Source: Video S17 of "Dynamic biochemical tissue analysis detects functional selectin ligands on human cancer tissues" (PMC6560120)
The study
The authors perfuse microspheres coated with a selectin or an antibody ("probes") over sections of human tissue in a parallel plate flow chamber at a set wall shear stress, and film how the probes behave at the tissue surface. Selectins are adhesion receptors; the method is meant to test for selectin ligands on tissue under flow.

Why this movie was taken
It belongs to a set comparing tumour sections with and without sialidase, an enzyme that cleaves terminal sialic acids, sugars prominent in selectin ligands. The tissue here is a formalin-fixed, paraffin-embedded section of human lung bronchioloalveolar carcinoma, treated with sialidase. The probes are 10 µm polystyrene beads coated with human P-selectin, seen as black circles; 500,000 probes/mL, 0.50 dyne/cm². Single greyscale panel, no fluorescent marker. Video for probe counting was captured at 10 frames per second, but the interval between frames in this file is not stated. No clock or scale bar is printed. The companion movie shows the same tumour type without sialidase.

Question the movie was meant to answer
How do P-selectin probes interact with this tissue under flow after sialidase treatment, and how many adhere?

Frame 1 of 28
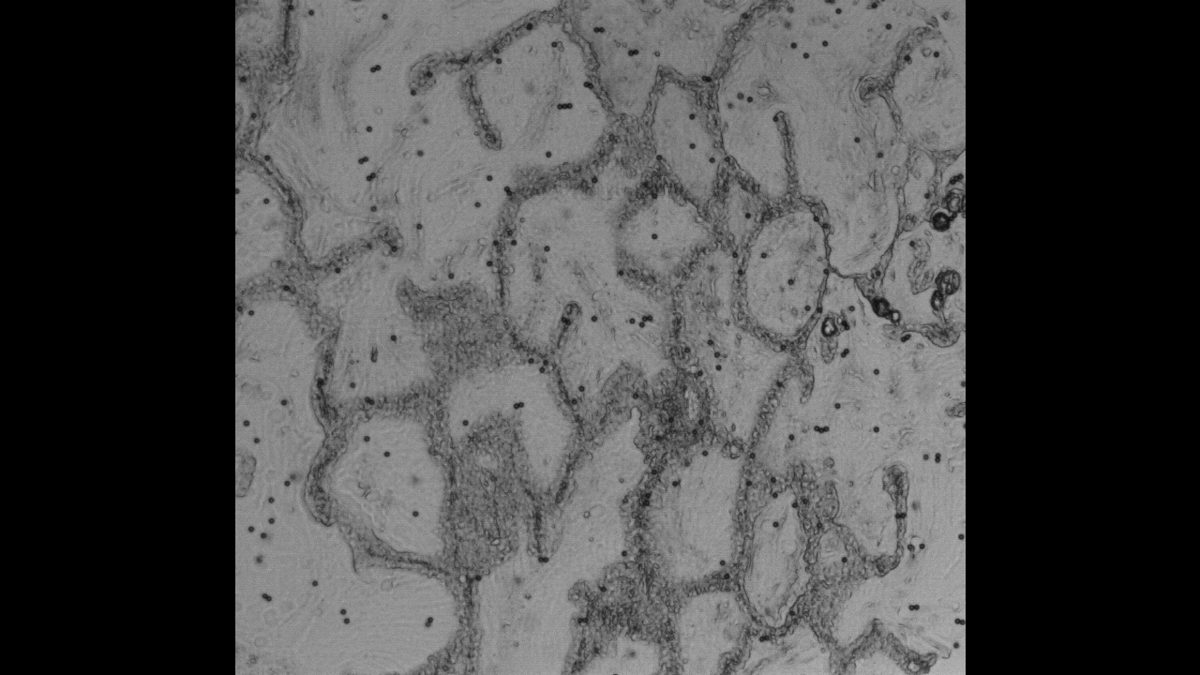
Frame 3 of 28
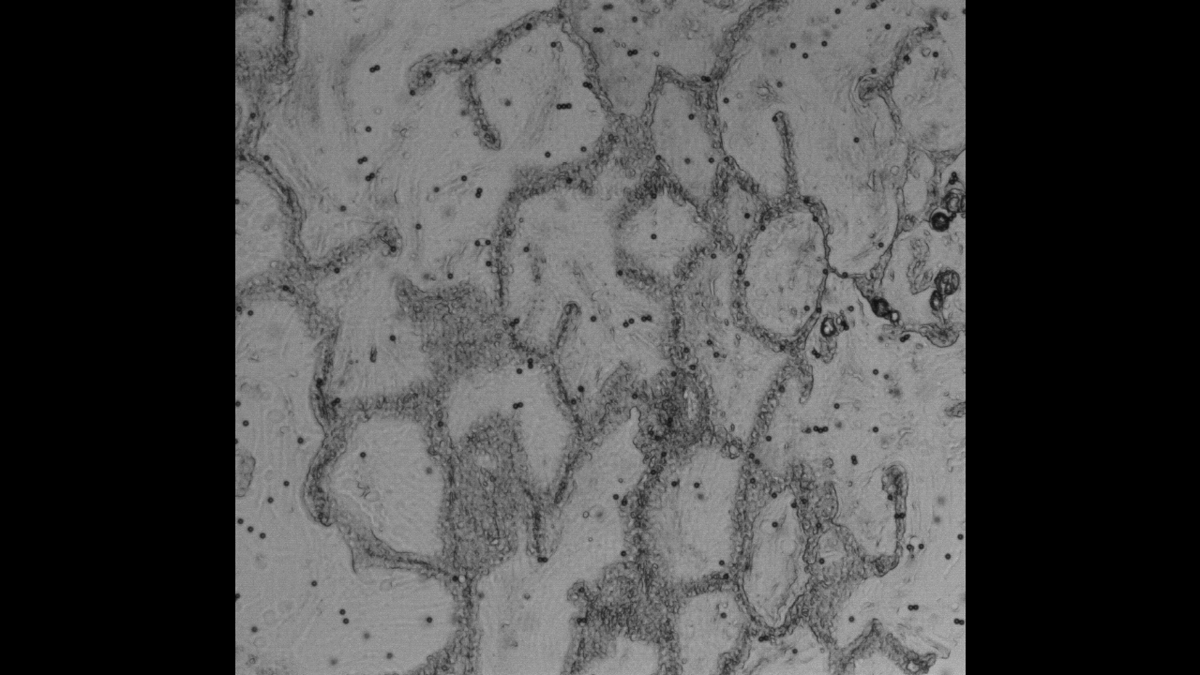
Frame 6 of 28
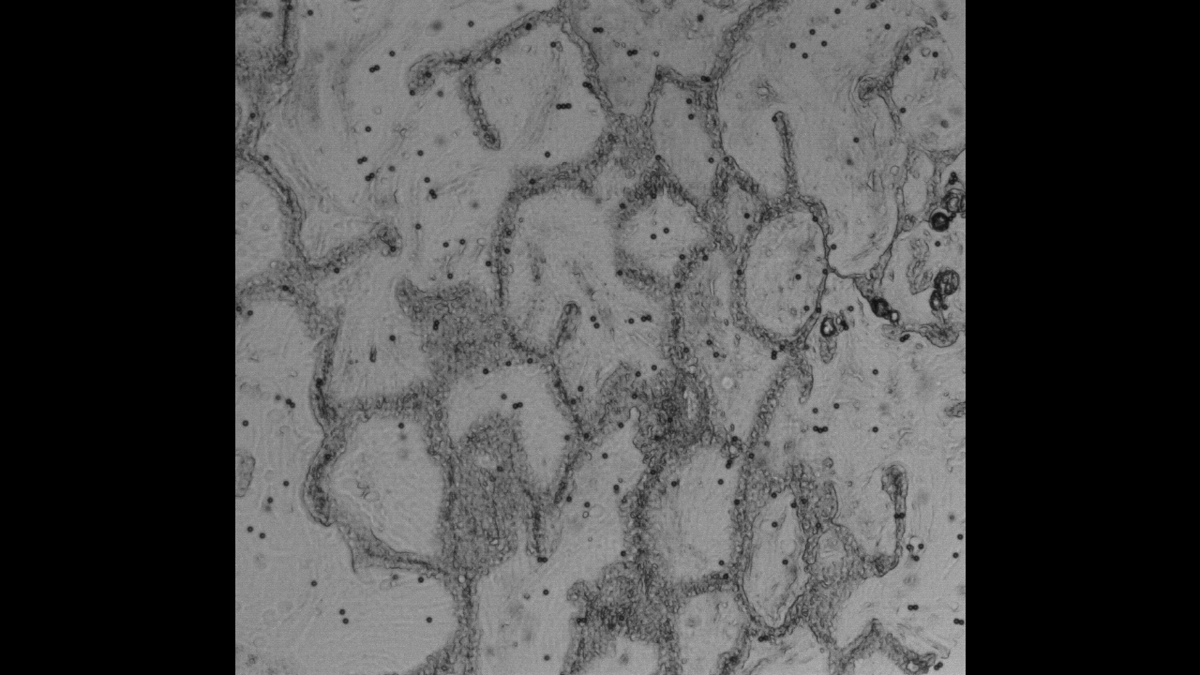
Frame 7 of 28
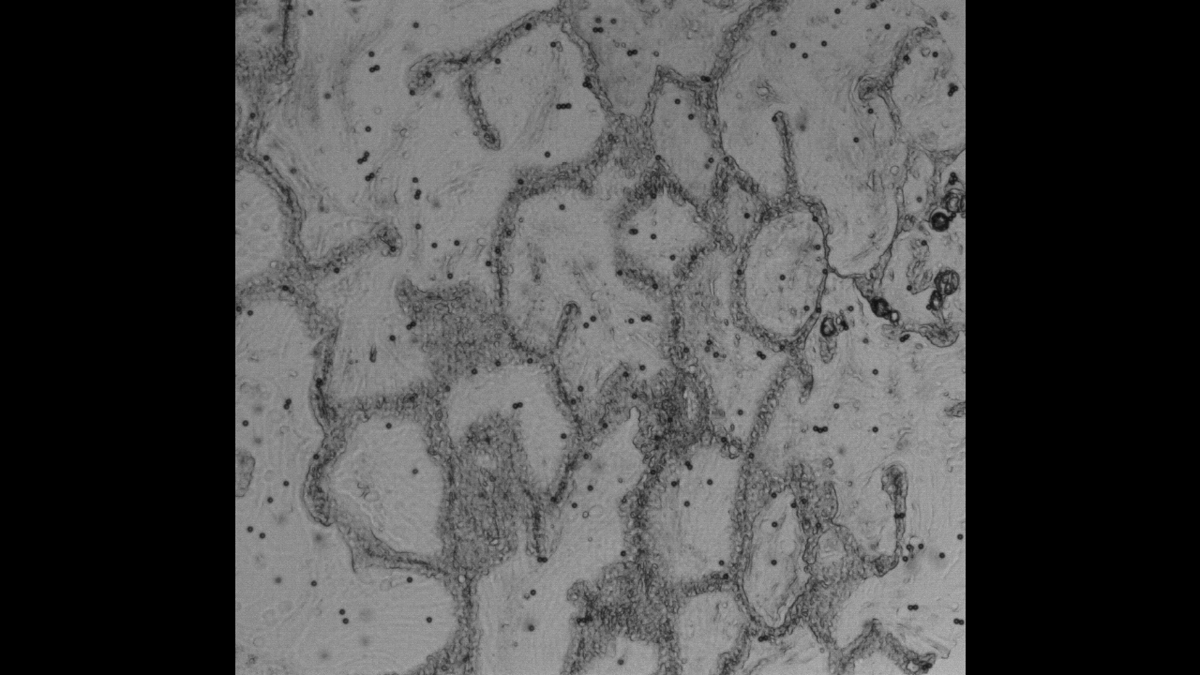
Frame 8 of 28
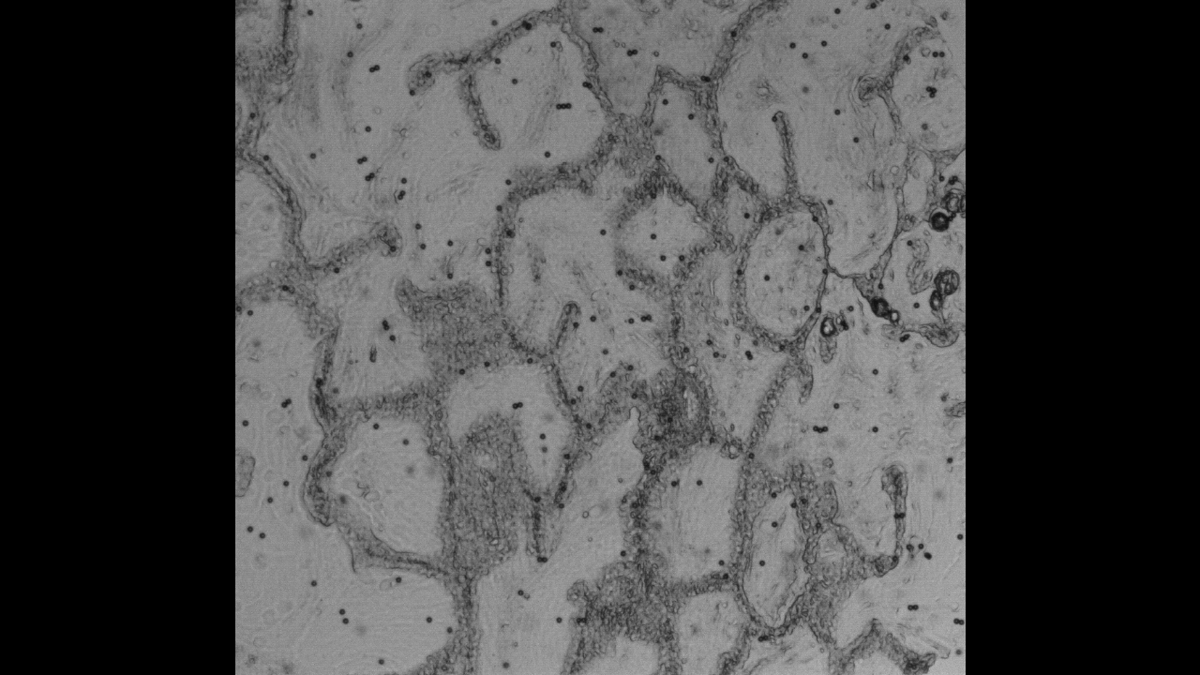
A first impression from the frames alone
After sialidase, attachment is nearly all-or-none: the fixed probes neither creep nor turn over. Seen: about 100 probes by the earlier tally keep their places through all 27 intervals, while most others pass without pausing. Very few show intermediate behaviour. Known: single P-selectin bonds are short-lived, so a few specific bonds under shear should give creeping, pausing and release. The companion untreated section reportedly has many creeping probes. Inference: the leftover contacts are either highly multivalent or not selectin bonds at all. Sialidase may have removed the dynamic binding and exposed a static background that a simple adherent count would score as specific.

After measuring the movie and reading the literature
Beads left after sialidase stick without rolling
In one movie of lung tumour tissue treated to remove sialic acids, 84 P-selectin beads stay put while nearly all others sweep past, whereas on the untreated companion section many beads creep slowly; why the fixed beads hold is untested.

The decisive tests are missing: no EDTA, blocking antibody or hIgG beads on sialidase-treated tissue, and no longer movie, were available. What follows separates what is seen from what is inferred.

Selectin bonds are brief, so a bead held by a few of them should creep, pause and let go. In S17 the fixed beads do not. Of 134 beads in frame 1, 84 keep their place to frame 28. Well-tracked sites moved at most 0.42 pixel, and none of the early 84 was confirmed to leave. Most others pass at 11-12 pixels per frame. Intermediate steps are rare, though not absent: a net 19 pairs at 2-8 pixels over 20 intervals. One loose bead cluster does tumble slowly across the field.

The same code finds creeping in untreated S16, net 880 pairs at 2-4 pixels over 16 intervals, and in untreated colon tumour S1. The only other sialidase movie opened, S15, is also fixed-or-passing. Neither negative control creeps; S2 has a fixed class, S3 almost none. S13 was not opened. Thus the pattern rests on two sialidase movies and one matched pair.

Why the beads hold is inferred. They lie on septa about in proportion to area. If the file runs at 10 frames per second, release is below about 0.013 per second, against a k_off near 2.8 per second measured on another tissue. This argues against ordinary rolling bonds; non-selectin or treatment-made sticking is about 55% likely. Several results speak against it or limit it. Fig. 6 EDTA and hIgG bars for untreated tissue are near zero while the treated bar is not. Fixed beads also occur in untreated S16 and S1. Fast beads peak at different speeds in S16 and S17, so timing or flow may differ. Fixed densities in S17 and S15 look higher than Fig. 6. The view lasts about 2.7 seconds, and firm beads had gathered before it. Multivalent resistant ligands remain possible, about 25%.

The paper reports the residual and its significance, and its counts pool rolling, transient and firm adhesion; I found no account of the residual's motion in the parts read. The nearest other paper opened, on L-selectin, reports that sialidase abolished adhesion. What is left as new is small: the residual beads in S17, and in S15, are fixed and do not creep. It is a caution about what an adherent count means, not evidence of a mechanism.

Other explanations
1. Highly multivalent, sialidase-resistant P-selectin contacts, about 25%. For: in Fig. 6 treated bronchioloalveolar tissue is significantly above EDTA and hIgG; fixed beads also occur on untreated P-selectin tissue. Against: 0 releases from 84 and no tissue preference; S16, presumably richer in ligand, shows mostly creeping.

2. Difference of timing, flow or section, with a very short view, about 15%. For: interval not stated; fast movers -20 versus -12 px/frame. Against: a 1.7-fold difference would not hide motion near 1-2 px/frame, since fixed beads jitter only 0.07 px.

3. Tissue specks, debris or tracking error, about 5%. For: about 3-5 of 84 suspicious; this error dominated S3 before a darkness test. Against: most crops are clear beads.

Within the best explanation, a background already present and one created by sialidase cannot be separated. Near-zero controls on untreated tissue favour the latter; fixed beads in S16 favour the former.

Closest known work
Nearest opened, apart from the source: PMC5345883 (Carlson et al. 2017, L-selectin DBTA; keyword passages). Same: coated beads over tumour sections, sialidase and EDTA reduce interactions. Differs: L-selectin, colon; movie caption says sialidase abolished adhesion; no fixed residual in the passages read.

PMC6560120 (source, opened in parts): same data; reports lower total adhesion and a significant residual, not its motion.

Not opened, search text only: PMC7443332 (tumour cells on E-/P-selectin, static versus dynamic) and PMC5663538 (rolling persistence on P-selectin).

Left as new: only the motion class of the residual beads in S17 and S15, fixed and not creeping. That firm background can coexist with specific rolling is established knowledge.

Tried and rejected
- Stage drift as the cause of apparent stillness: at most about 1.2 px and removed.
- Detector blind to creeping: it finds creeping in S16 and S1.
- Three apparent releases: bead still present.
- Tissue posing as beads: minor in S17 crops; large in S3 until a darkness test.
- Preference of fixed beads for septa: none seen.
- My earlier wordings 'creeping removed entirely' and '5 of 5 movies': withdrawn; a small net excess remains and S3 lacks the fixed class.
- Same beads in S1 and S2: 6 of 31 coincide, chance 0-1; could be tissue specks, not checked by eye, so not used.

